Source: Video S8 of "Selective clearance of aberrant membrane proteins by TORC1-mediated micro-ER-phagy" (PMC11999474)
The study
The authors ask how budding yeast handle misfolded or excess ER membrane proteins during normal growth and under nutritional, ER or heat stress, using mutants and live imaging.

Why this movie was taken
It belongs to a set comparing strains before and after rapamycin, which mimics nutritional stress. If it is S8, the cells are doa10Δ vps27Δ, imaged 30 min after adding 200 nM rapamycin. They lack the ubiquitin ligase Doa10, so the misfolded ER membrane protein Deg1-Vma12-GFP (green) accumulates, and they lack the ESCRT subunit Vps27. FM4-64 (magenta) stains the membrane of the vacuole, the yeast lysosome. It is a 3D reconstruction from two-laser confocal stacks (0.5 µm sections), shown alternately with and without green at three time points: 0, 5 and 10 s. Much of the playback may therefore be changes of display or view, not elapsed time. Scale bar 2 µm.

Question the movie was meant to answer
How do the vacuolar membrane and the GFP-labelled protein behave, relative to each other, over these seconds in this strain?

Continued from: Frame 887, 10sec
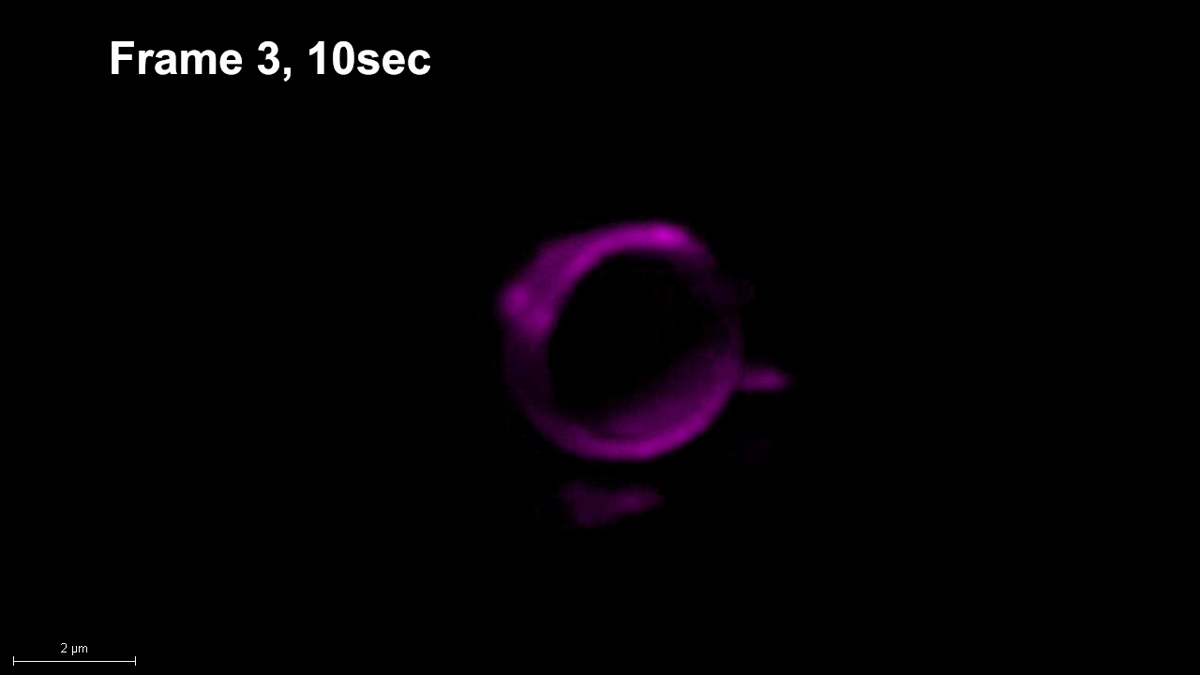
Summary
The yeast vacuole is a lysosome that can degrade ER protein delivered to it, including by microautophagy, when its membrane folds inward around cargo. If this is the doa10Δ vps27Δ strain, Deg1-Vma12-GFP accumulates without Doa10, and rapamycin should promote autophagy while ESCRT-0 is missing. FM4-64 shows one vacuole about 4 µm across, with an unstained lumen. Its size and round outline are unchanged in matching near face-on views at 0, 5 and 10 s, and no inward tube, pinching or internal vesicle appears. Most other movement is rotation at a stopped clock: curved side wall widens with tilt and withdraws again at each time.

Between the three volumes, the FM4-64-rich sites around this quiet membrane do change. One rim spot loses its sharp focus by 5 s and shows two foci at different depths at 10 s; the other shifts about 0.4 µm along the rim. A separate body beside the vacuole becomes compact and more than twice as bright between 5 and 10 s, and another rearranges. These are probably endosomes, docked or close by.

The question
The movie answers this partly. For the vacuolar membrane, the outline is stable for 10 s with no clear invagination. In another movie of this study, whose strain and treatment I could not confirm, an inward fold deepens and a separate body is seen in the lumen within 5 s, so an event of that size and speed would have been visible here. A movie whose first three images match this cell continues for 20 images, about 95 s if the 5 s spacing holds, and there too the ring keeps its size and the lumen stays clear. A shallow fold or an event at an omitted cap could still be missed. For the GFP-labelled protein there is no answer: GFP is not displayed at any point, so contact, exclusion or uptake cannot be judged. The result is compatible with Vps27 being needed for membrane engulfment, as reported for vacuolar membrane proteins after TORC1 inactivation (PMC7542719), but one cell without its control cannot show that. Uptake of ER whorls during ER stress did not strictly require the ESCRT genes tested (PMC4163648), so the need for ESCRT may depend on cargo and stress.

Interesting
1. One rim spot changes from a single dense focus to two at different depths within 10 s, while the wall keeps its shape. Endosomes docking and moving on the vacuole, perhaps class E compartments, fit better than a fixed ridge. I am confident of the redistribution and unsure of the identity. Labelling an endosomal protein such as Snf7 or Vps10, and restoring VPS27, would test this.

2. The body beside the opposite wall is dim at 0 and 5 s but compact and over twice as bright at 10 s in the same view, while a fainter body near it almost disappears. Motion into the imaged slab, compaction or fusion could do this. I am confident of the brightening and have low confidence in fusion. Faster, deeper volumes with an endosome marker would separate these.

3. FM4-64 membrane is active outside this vacuole while the vacuole itself takes nothing visible in. Perhaps the block, if there is one, lies in bending the vacuolar membrane inward rather than in bringing membranes to it. Confidence is low from one cell. Scoring folds and docked bodies per minute with and without VPS27, with GFP displayed, would test it.

